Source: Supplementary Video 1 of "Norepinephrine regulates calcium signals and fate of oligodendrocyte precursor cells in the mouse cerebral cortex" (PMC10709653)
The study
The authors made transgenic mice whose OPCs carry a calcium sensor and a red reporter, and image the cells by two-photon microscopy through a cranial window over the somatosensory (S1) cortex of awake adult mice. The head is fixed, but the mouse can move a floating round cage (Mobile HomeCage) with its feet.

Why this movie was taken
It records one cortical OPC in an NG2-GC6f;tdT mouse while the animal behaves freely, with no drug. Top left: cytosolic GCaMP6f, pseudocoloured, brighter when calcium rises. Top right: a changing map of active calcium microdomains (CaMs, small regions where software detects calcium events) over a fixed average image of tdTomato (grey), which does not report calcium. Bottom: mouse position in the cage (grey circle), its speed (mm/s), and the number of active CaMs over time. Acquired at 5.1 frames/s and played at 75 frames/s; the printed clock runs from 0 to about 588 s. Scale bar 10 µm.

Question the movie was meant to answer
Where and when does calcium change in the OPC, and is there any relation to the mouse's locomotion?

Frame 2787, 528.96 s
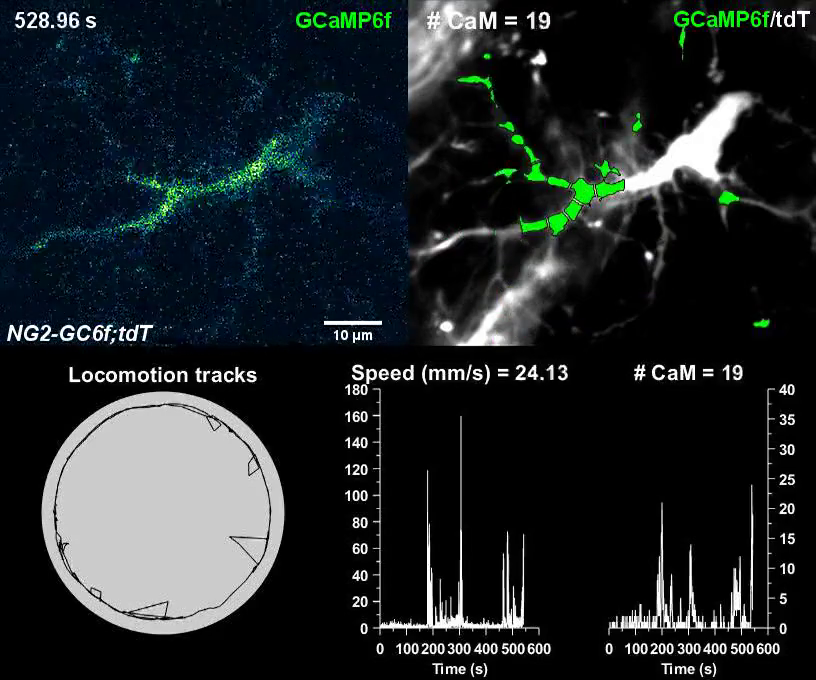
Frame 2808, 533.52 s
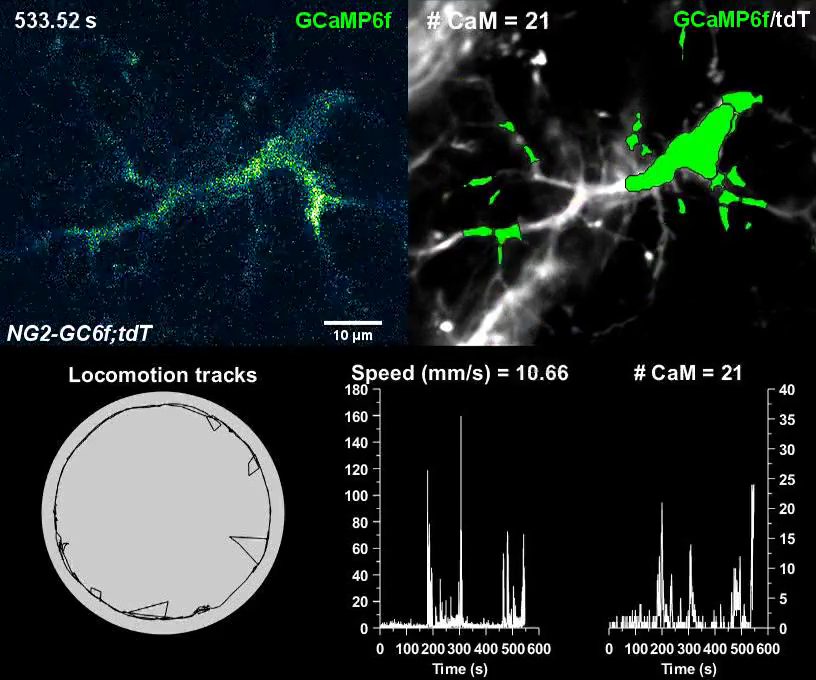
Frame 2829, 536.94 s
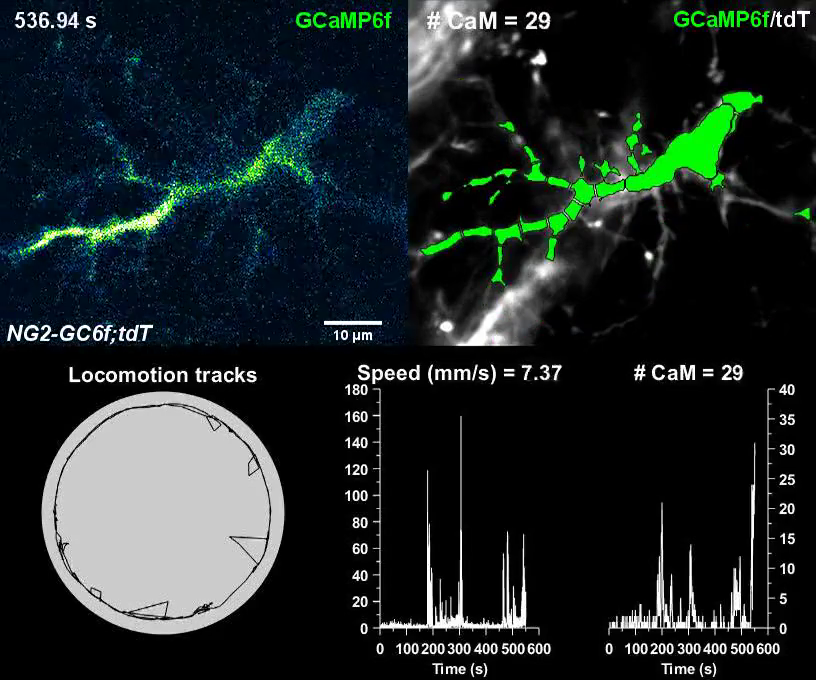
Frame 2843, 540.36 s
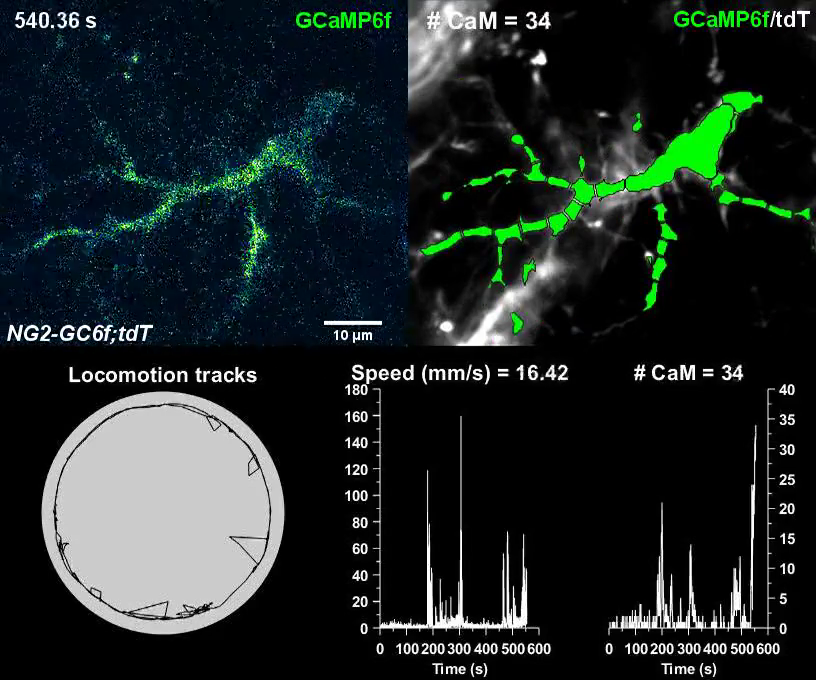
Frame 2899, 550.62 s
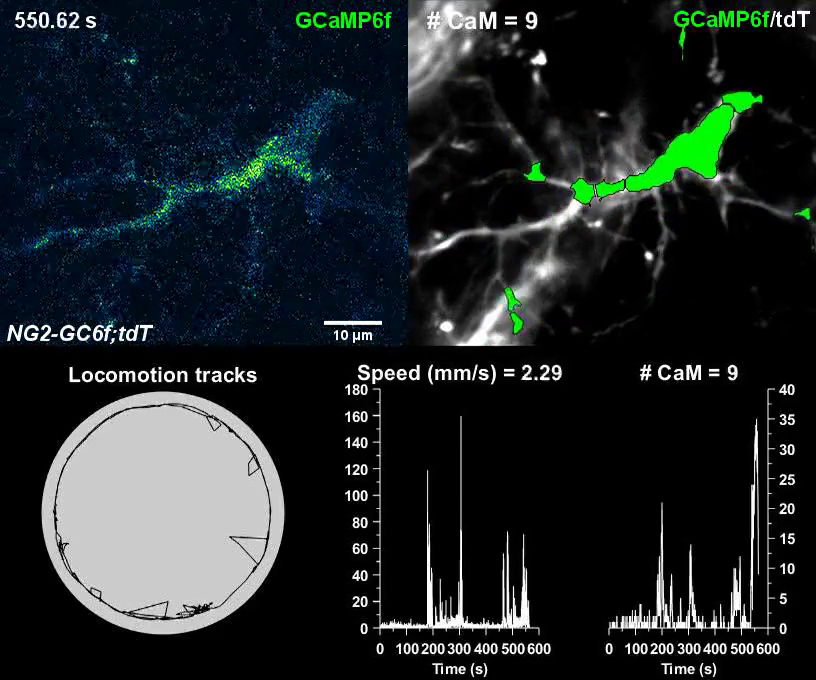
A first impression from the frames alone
The soma joins only after closely spaced bouts, and then stays active for about 24 s. Frames: earlier responses with up to about 21 active sites never fill the soma. In the last response, activity reaches the primary process at 528.96-530.10 s, a soma-wide domain appears by 531.24 s, and it lasts until about 555 s while branches flash and clear within seconds. Inference: the cell may sum repeated drive until the soma crosses a threshold, so the soma reports sustained arousal and single branches report brief input. Known: somatic calcium can regulate transcription in other cells. This happened once, and a software threshold or focus shift could add to the apparent duration.

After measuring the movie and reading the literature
Glial cell body joins one locomotion calcium response
In one precursor cell, calcium in the cell body clearly rose in 1 of 8 walking bouts, as a brief peak with a weak shoulder; the source paper already plots this event and interprets such events as a high threshold.

The claim is that this OPC's soma responds only after closely spaced bouts and then stays active for about 24 s, perhaps because repeated drive sums to a threshold. The decisive tests, many OPCs with controlled bout spacing and a moving tdTomato trace, cannot be run on these movies. The one comparison possible, between bout clusters in this cell, went against bout spacing.

The somatic event exists, once: 1 of 8 active bouts in 1 cell. The soma-wide domain is drawn from about 531 to 555 s and in no other kept frame. In the GCaMP pixels the soma climbs to +64% at 535.0 s, drops to +6% by 538.4 s, forms a second hump of 20-26% at 545-551 s and ends by 558 s. It is a short peak with a slow shoulder; the uniform 24-s box is, by inference, a product of the event-end rule. Pooled branches also stay raised until about 556 s, and the domain beside the soma lasts 22.8 s; the soma's run is still the longest, with a median of 9.1 s.

Motion does not readily explain the peak: shifts are at most 0.3 px and saturation is slight, and a bystander punctum dims rather than brightens. That dimming does suggest a focus change, which might shape the shoulder. The authors subtract tdTomato from microdomain traces, and their soma plot keeps the peak.

Between 491.7 and 523.6 s no sampled speed exceeds 10 mm/s, then one continuous bout runs to 548 s. Two earlier clusters covered similar sampled distance (482 and 428 mm against 417 mm) without the soma, although with faster peaks in some. Duration of movement fits better than spacing, from one event. In one slice cell under constant phenylephrine the soma joins about 60 s after the first branches, which may be accumulation or drug penetration. Against summation over time, a branch beside the soma lights at 533.5 s, the soma peaks before the largest left-branch flash, small humps after earlier bouts suggest grading, and 23 domains were active at 525.5 s without the soma. Neither in vivo comparison movie shows a soma-wide domain, but those are other cell states.

The paper already contains the result. Fig. 2 is this cell and Fig. 2i plots the peak and hump; the text calls somatic transients rare and confined to intense locomotion, and proposes a high summation threshold. In astrocytes, noradrenaline-gated centripetal integration and a spatial threshold for somatic surge are published.

Verdict: a real single event, described too strongly, already plotted and interpreted by the authors.

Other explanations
(a) Spread from a branch beside the soma, not summation over time: for, right branch flash at 533.5 s and soma peak 1.5 s later; against, the soma box and process base were already rising at 529-532 s. About 30%; not exclusive of accumulation.
(b) Threshold on number of active domains: 22 were active just before the soma box, but 23 at 525.5 s and about 21 near 200 s without it, so no clean count threshold. About 20%.
(c) Graded response with a detection cut-off: small slow somatic humps follow earlier bouts (200-215 s, about 483 s) and appear as low humps in Fig. 2i, which counts against all-or-none recruitment. They follow focus-like dips, so ambiguous. About 30%.
(d) Focus or brain motion alone: about 10-15%. Dips at bout onsets in soma and punctum show motion effects are present; the peak has the opposite sign to the punctum and persists in the paper's trace. Motion may shape the shoulder.
(e) Repeated closely spaced bouts specifically: about 10%. In the same cell, 0 of 2 earlier active clusters with similar sampled path (175-245 s, 445-515 s) recruited the soma, and the final response is one continuous bout (bout 11).

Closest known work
PMC10709653 (opened; source paper): same cell, same event, same threshold reading. Left over: only the untested question of bout duration or spacing.
PMC11089000 (opened in passages): hippocampal astrocytes integrate process calcium centripetally to the soma over seconds, conditional on arousal and locus coeruleus noradrenaline. Same idea; different cell type, tested in many cells.
PMC11649242 (opened in passages): cortical astrocyte soma joins when about 23% of the arbor is active. Same threshold concept, spatial rather than temporal; astrocytes.
PMC5052029 (abstract only, not opened): NG2 cells integrate synaptic input linearly, with dendritic and global calcium signals. Same cell type; synaptic, not noradrenergic or behavioural.
PMC10644703 (search listing only): in vivo activity-dependent oligodendrocyte calcium.

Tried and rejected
Common gain or background change: local background rises by at most about 10 display units, well below the soma change, and the punctum falls. Registration jump, duplicated frames, saturation: not found. Pure count threshold: 23 active domains without the soma. Path length or peak speed as trigger: earlier clusters equal or exceed the last. Videos 2 and 3: no soma-wide domain; 8-30% changes in Video 2 regions look like drift or focus, moving in opposite directions with sharp dips. Positive control, Video 6: the same measure finds a clear somatic rise. A first run of that analysis ran out of memory. Could not be run: dynamic tdTomato (the shown image is static), many OPCs, spaced versus clustered stimulation.

